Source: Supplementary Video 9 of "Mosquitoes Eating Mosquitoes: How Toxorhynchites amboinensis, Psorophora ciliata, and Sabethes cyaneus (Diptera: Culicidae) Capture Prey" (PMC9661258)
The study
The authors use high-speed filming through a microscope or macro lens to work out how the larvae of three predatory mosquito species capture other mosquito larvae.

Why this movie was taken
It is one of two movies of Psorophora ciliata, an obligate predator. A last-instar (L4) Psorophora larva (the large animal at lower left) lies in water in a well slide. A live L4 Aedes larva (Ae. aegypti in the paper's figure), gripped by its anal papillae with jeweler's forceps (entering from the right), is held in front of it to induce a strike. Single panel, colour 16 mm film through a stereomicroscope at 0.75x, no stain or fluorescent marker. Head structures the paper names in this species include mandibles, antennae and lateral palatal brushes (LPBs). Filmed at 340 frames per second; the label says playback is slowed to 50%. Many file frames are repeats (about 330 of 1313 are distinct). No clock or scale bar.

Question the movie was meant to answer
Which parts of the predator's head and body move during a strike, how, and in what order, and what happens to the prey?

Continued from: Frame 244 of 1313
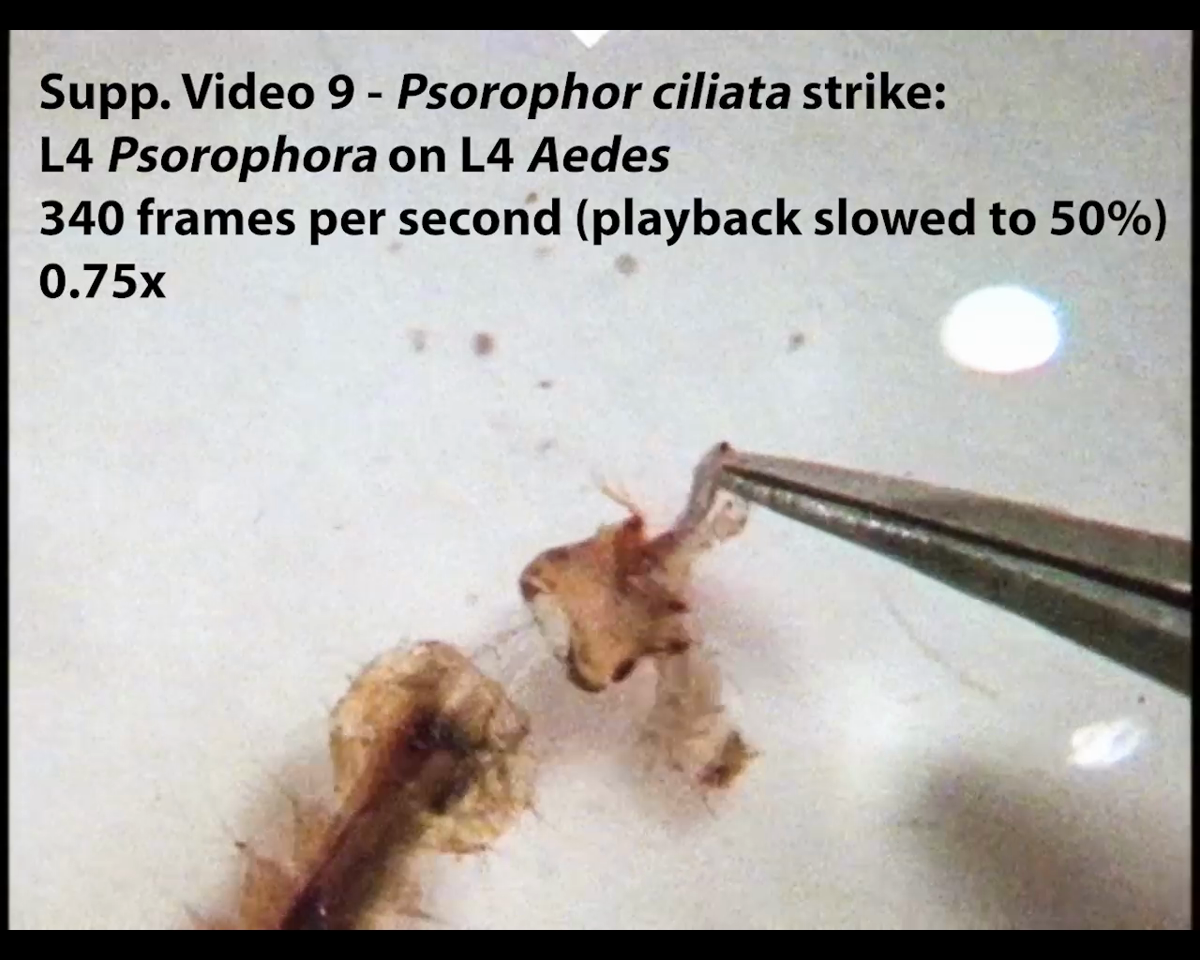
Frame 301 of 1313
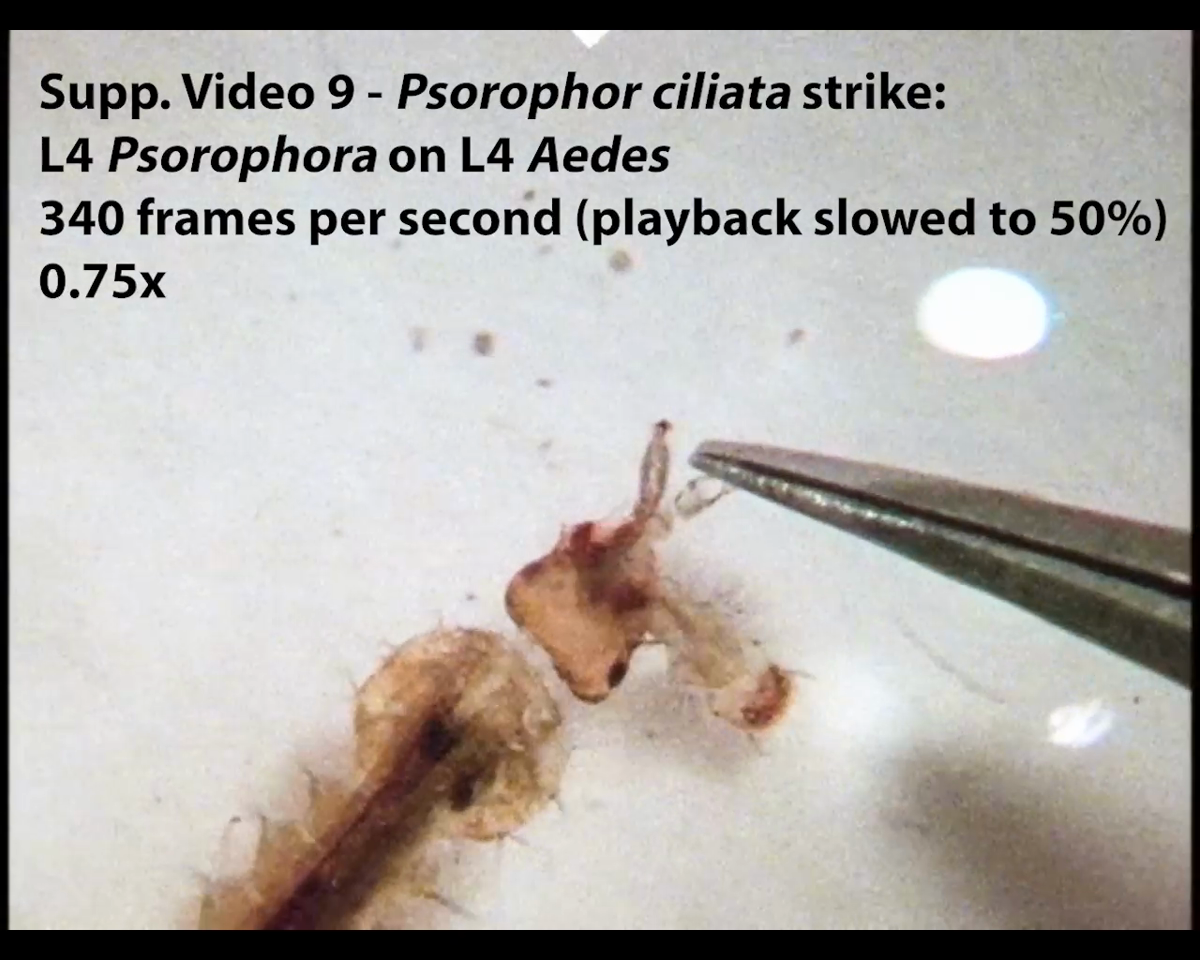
The *Psorophora* larva now completes its grasp and begins to reel its head back in, over about 42 ms (if the distinct frames are evenly spread). The LPB filaments fold away and the blunt points beside the prey merge into a dark mass across the *Aedes* trunk, mostly before the neck has visibly shortened much. Closure therefore leads retraction, although the mandibles are still hidden.

The translucent neck then shortens to a narrow gap, far more slowly than it shot out. The head first pulls back with the prey; later it nearly stops while the thorax advances toward it. Neck retractor muscles are probably folding the membrane as haemolymph pressure falls. Because the forceps still hold the prey's tail, the same pull may draw the predator's body forward.

The prey's siphon and anal segment spread apart as its trunk moves with the predator's head, supporting a firm mid-body hold. Its front end swings outward smoothly, probably levered by the grip; no clear lashing is seen.

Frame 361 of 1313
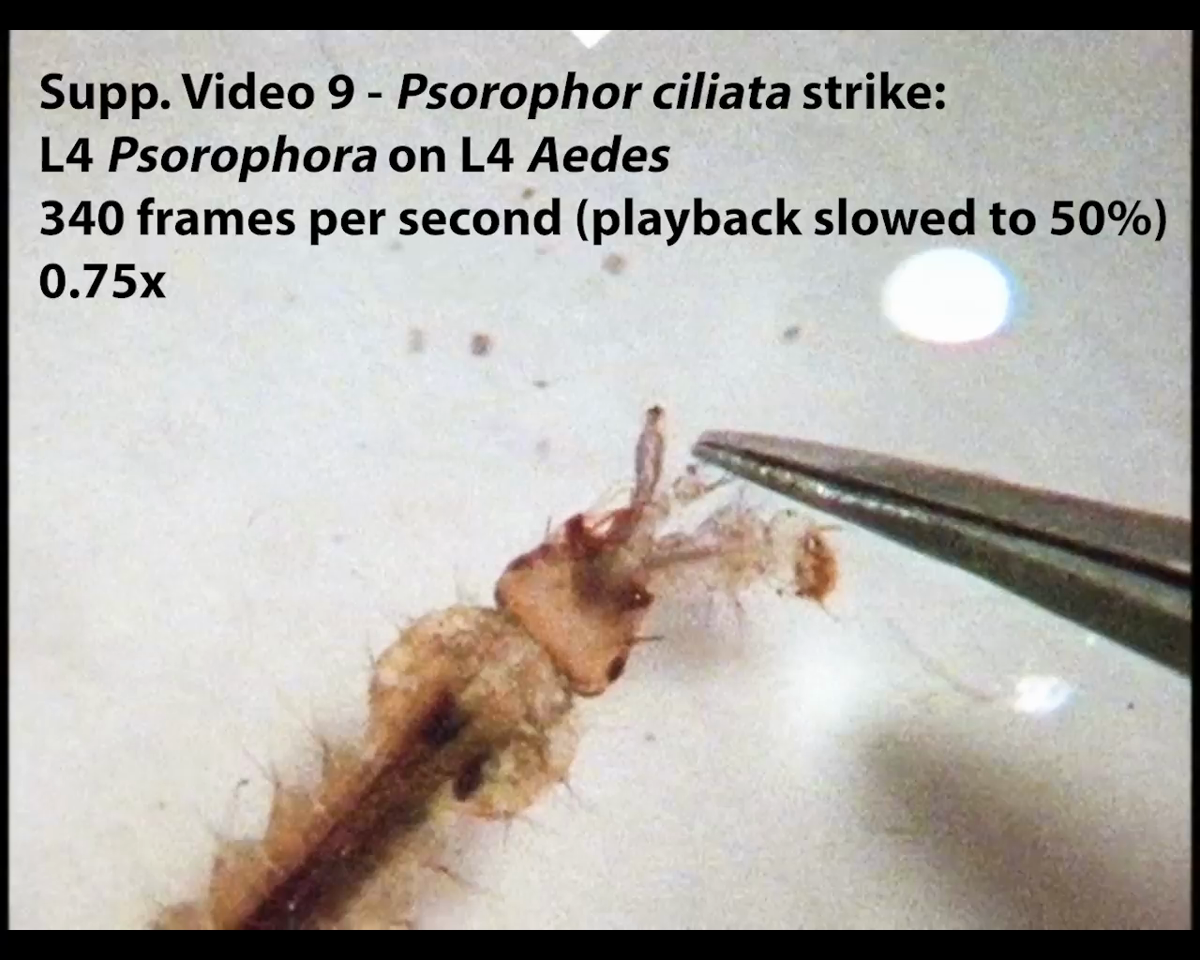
The *Psorophora* larva finishes recovering its head while keeping its catch. Over roughly 44 ms (if the distinct frames are evenly spread), the last gap at the neck closes within the first third, mainly because the thorax advances against a nearly stationary head. The neck membrane is probably refolding under retractor muscles, with the head anchored to tethered prey. Once seated, the head and thorax barely move, so the fast lunge has given way to holding.

The *Aedes* trunk now bends sharply at the predator's mouth, with head and tail projecting on the same side. A dark area shows through the front of the predator's head where the two limbs of the prey converge; it was absent before the strike, and is probably the folded trunk, the closed mouthparts, or both, seen through thin cuticle. The prey's front half keeps swinging toward the forceps, slowing after the neck closes, while the siphon stays nearly still. Inward pull by the mouthparts could fold the soft trunk this way, as could the prey's own flexion; one smooth swing without reversal is not clear lashing. As the front half clears the near corner of the predator's head, a dark tip appears there, probably the base of a folded LPB, and the prey enters between the two corners. That fits a central mandibular grip, though the jaws and any piercing remain hidden.

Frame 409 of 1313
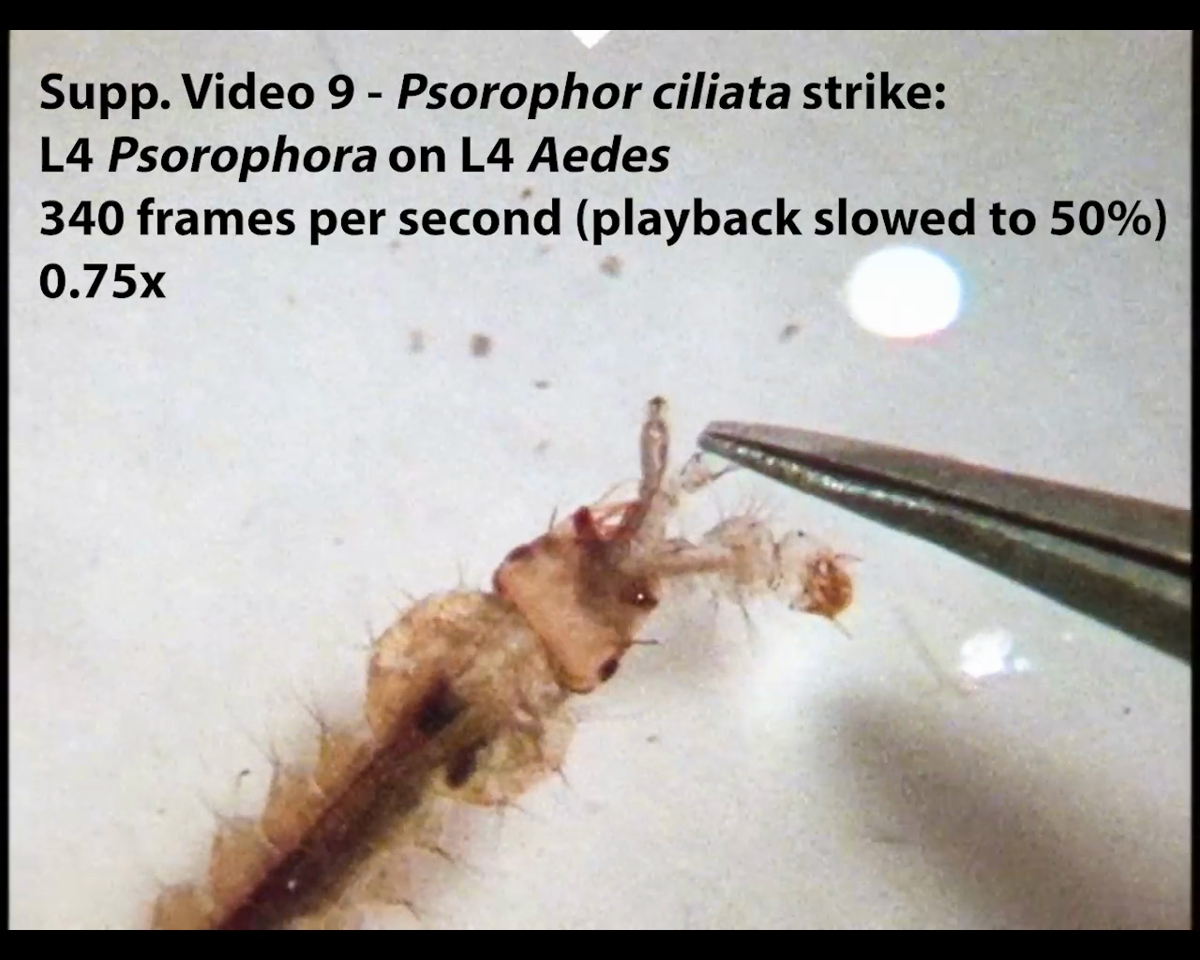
The *Psorophora* larva has changed from striking to holding. Over roughly 35 ms (if the distinct frames are evenly spread), its head stays seated on the thorax and the neck does not reopen; the head barely shifts while the thorax swings slightly sideways behind it. Muscle is probably keeping the neck retracted and the jaws closed, with no second lunge.

The *Aedes* siphon follows a small lift of the forceps, while the bend of its trunk stays at the predator's mouth; that local anchoring supports a maintained mid-body grip. The prey's front half has stopped swinging toward the forceps and drifts slowly and steadily away from them, its head turning a little. The folded trunk is probably relaxing elastically or being turned by the forceps, though weak prey muscle activity is possible; there is no lash. Fine curved filaments, probably from the folded far LPB, show beside the trunk, but chewing and piercing remain hidden.

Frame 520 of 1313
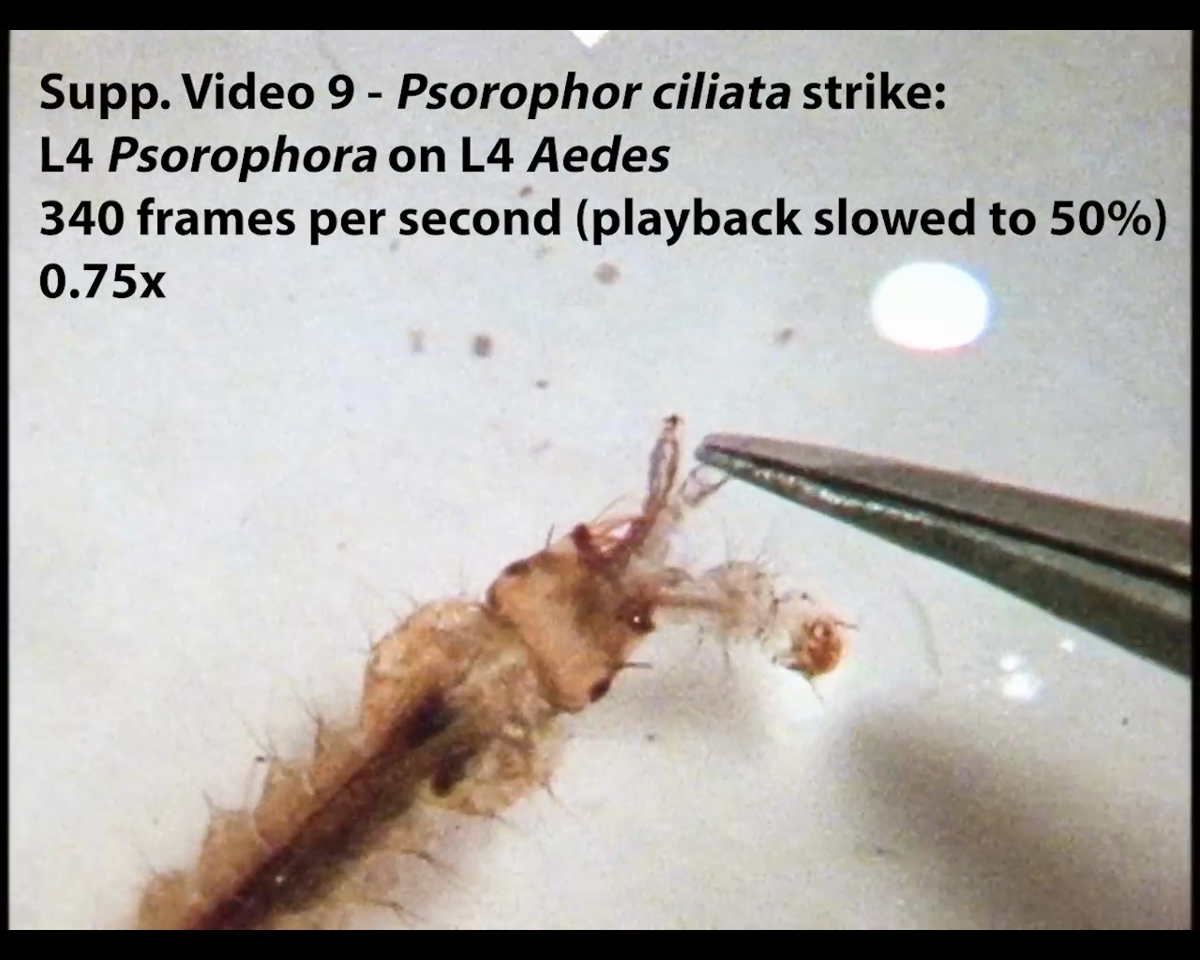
The *Psorophora* larva keeps its hold without a second lunge. Over roughly 80 ms (if the distinct frames are evenly spread), its head stays seated and its neck shut, while head and thorax drift slightly backward together. Sustained muscle tension probably keeps the jaws closed and the neck retracted; the drift could be a weak pull on the prey or a push from the slowly lowering forceps.

The *Aedes* front half keeps swinging slowly and smoothly away from the forceps, and its head rolls a little. Its siphon tilts slightly toward the forceps, yet the bend of the trunk stays at the predator's mouth. Both ends can shift while the middle stays fixed, so the mid-body grip is holding. Elastic relaxation or leverage from the forceps probably drives the swing; a weak muscle bend remains possible, but no lash is seen. The presumed far LPB stays folded beside the trunk, so these brushes are not repeatedly sweeping. Chewing and piercing remain unconfirmed.

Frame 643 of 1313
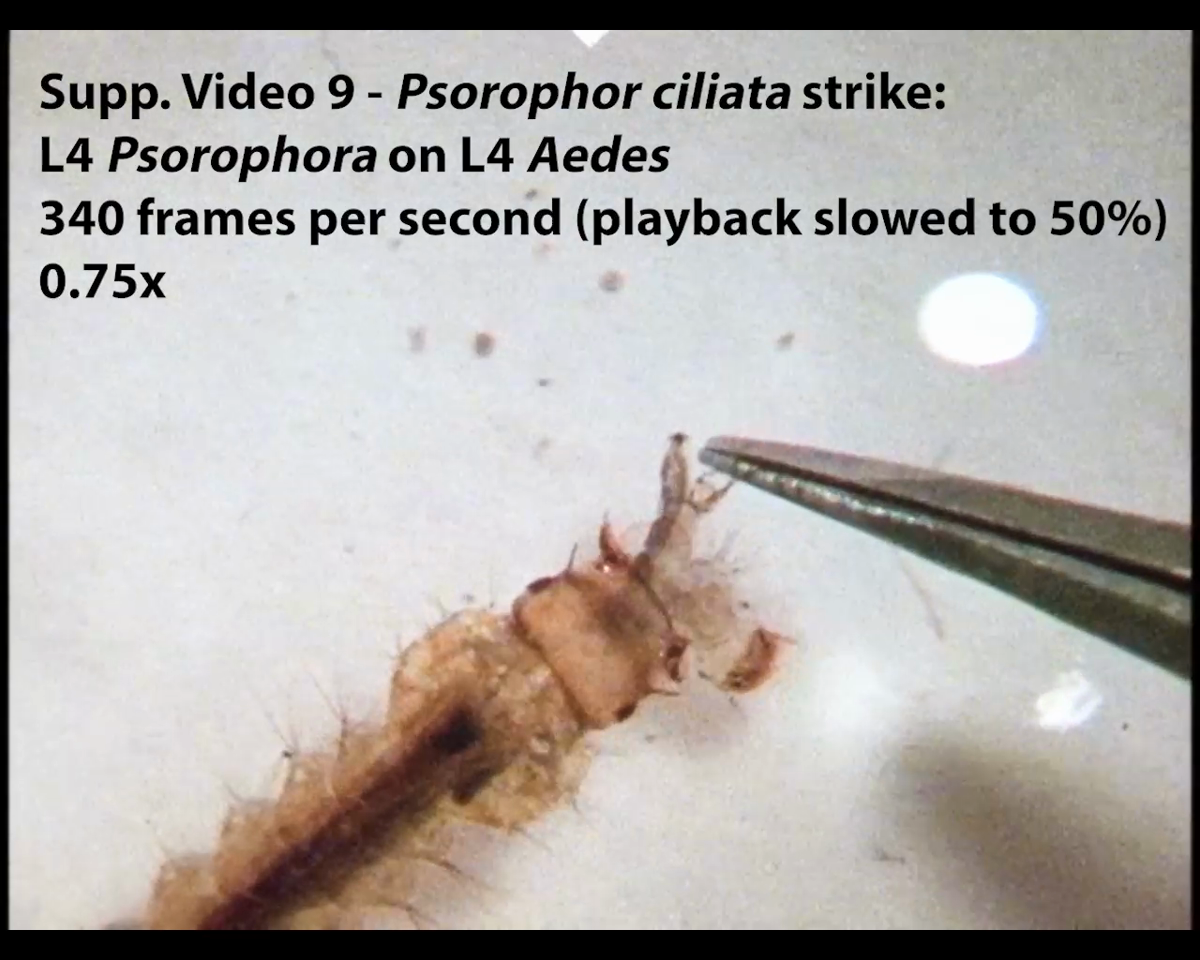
The *Psorophora* larva now reopens its mouthparts while keeping its head seated, probably to shift or renew its hold. Over roughly 90 ms (if the distinct frames are evenly spread), the near presumed LPB first edges outward. Late in the interval the far one lifts its curved filaments off the prey's trunk, gathers into a point and swings away. Both end spread at the head corners. The earlier static fold was therefore only a pause. Because the neck stays shut, brush opening does not require a lunge; it may be driven by local muscles or a modest pressure rise.

The *Aedes* front half draws closer, roughly halving the gap between its head and the predator's near corner, and its head rolls. The broad trunk now lies across the predator's mouth. Hidden mandibles may be pulling it in as the brushes loosen, but the predator's head also drifts sideways toward it, and prey bending or tilting in depth could shorten the view. A partial release is possible; biting remains unconfirmed.

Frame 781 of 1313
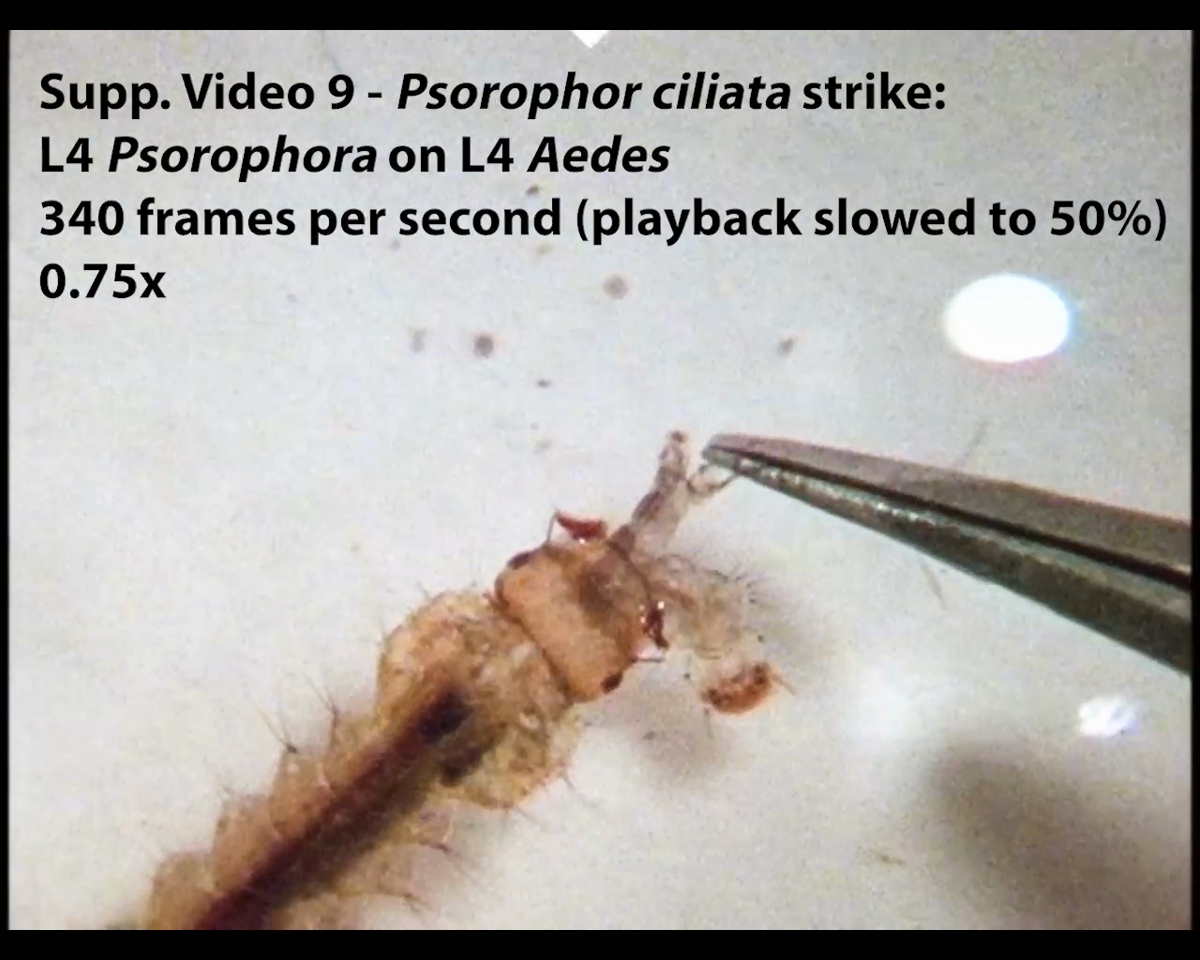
The *Psorophora* larva keeps its catch with its brushes held open, so something other than closed LPBs, probably the mandibles, now bears the load. Over roughly 100 ms (if the distinct frames are evenly spread), the far LPB swings farther out and back during the first third, then stays there; the near one remains spread at its corner. This sustained opening fits steady muscle pull or pressure in the head, and may clear space for the jaws to work.

The predator's head and thorax swing sideways together, largely undoing the sideways shift of the previous interval, with the neck still shut and no backward pull. The middle of the *Aedes* trunk travels with the mouth while the forceps barely move, so its rear abdomen slants and straightens between the two holds. That weakens the earlier idea of a partial release. The prey's front half swings smoothly away from the forceps, then nearly stops, and the gap between its head and the predator's near brush widens again, so the earlier narrowing was not steady ingestion. Neither a lash nor chewing is visible.

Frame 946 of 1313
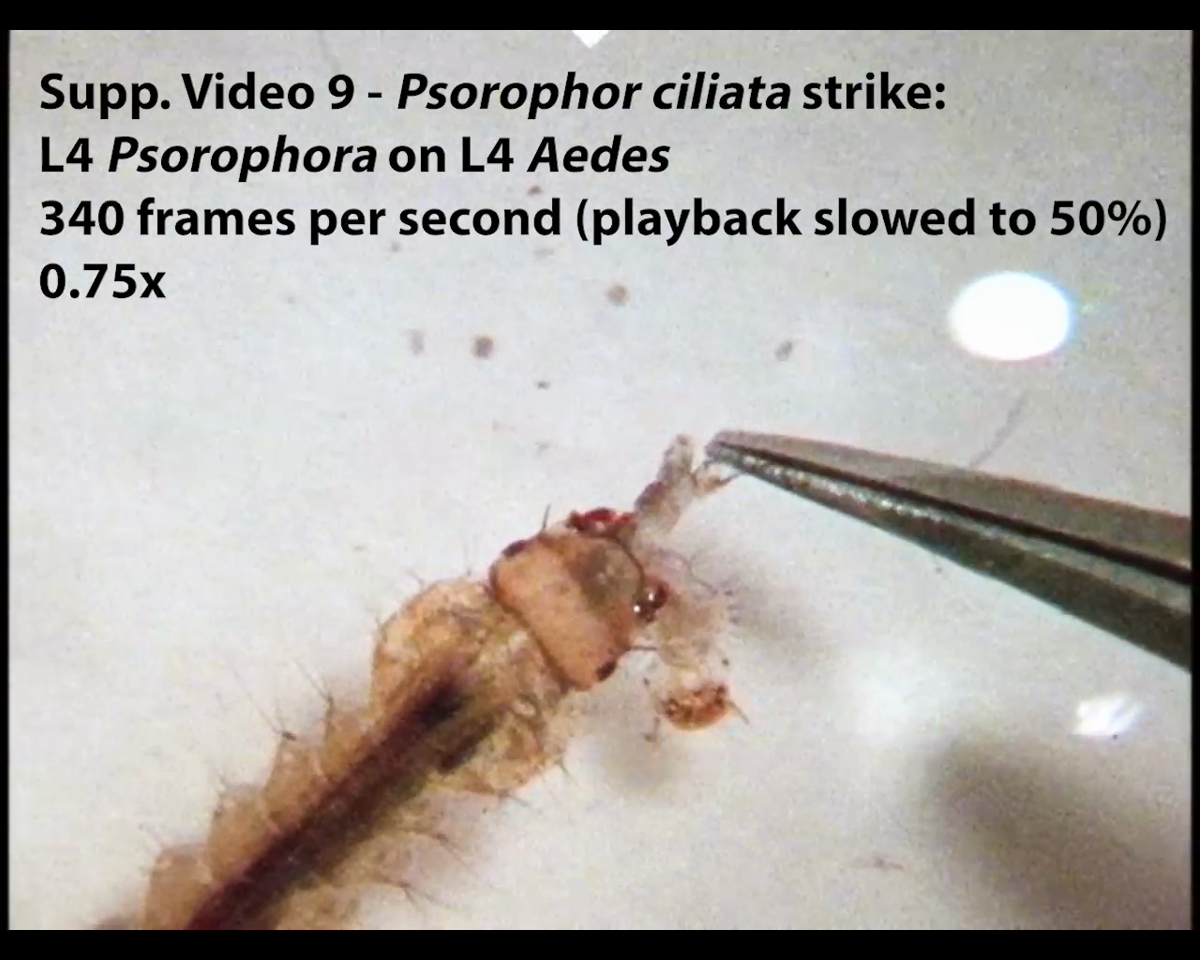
The *Psorophora* larva closes its brushes again without lunging, completing a slower open-and-close cycle around prey it already holds. Over roughly 120 ms (if the distinct frames are evenly spread), the far LPB swings back against the base of the prey's rear abdomen, and the near one draws from a pointed spread into a compact mass. Both do this mainly in the first third, then stay mostly folded. Local muscles probably drive this stroke, since the neck stays shut. Wide opening was therefore one phase of re-gripping or handling, not a lasting way to clear space for the jaws.

The *Aedes* front half resumes its smooth swing away from the forceps, so its head comes to lie closer to the side of the predator's head, near the eye, rather than closer to the mouth. Its trunk now hugs the predator's mouth, and less rear abdomen shows before the siphon. The brushes and mandibles may be pulling the bend inward, but brush overlap, tilting in depth or prey flexion could also shorten the view. Swallowing and mandible strokes remain unseen, and no lash occurs.

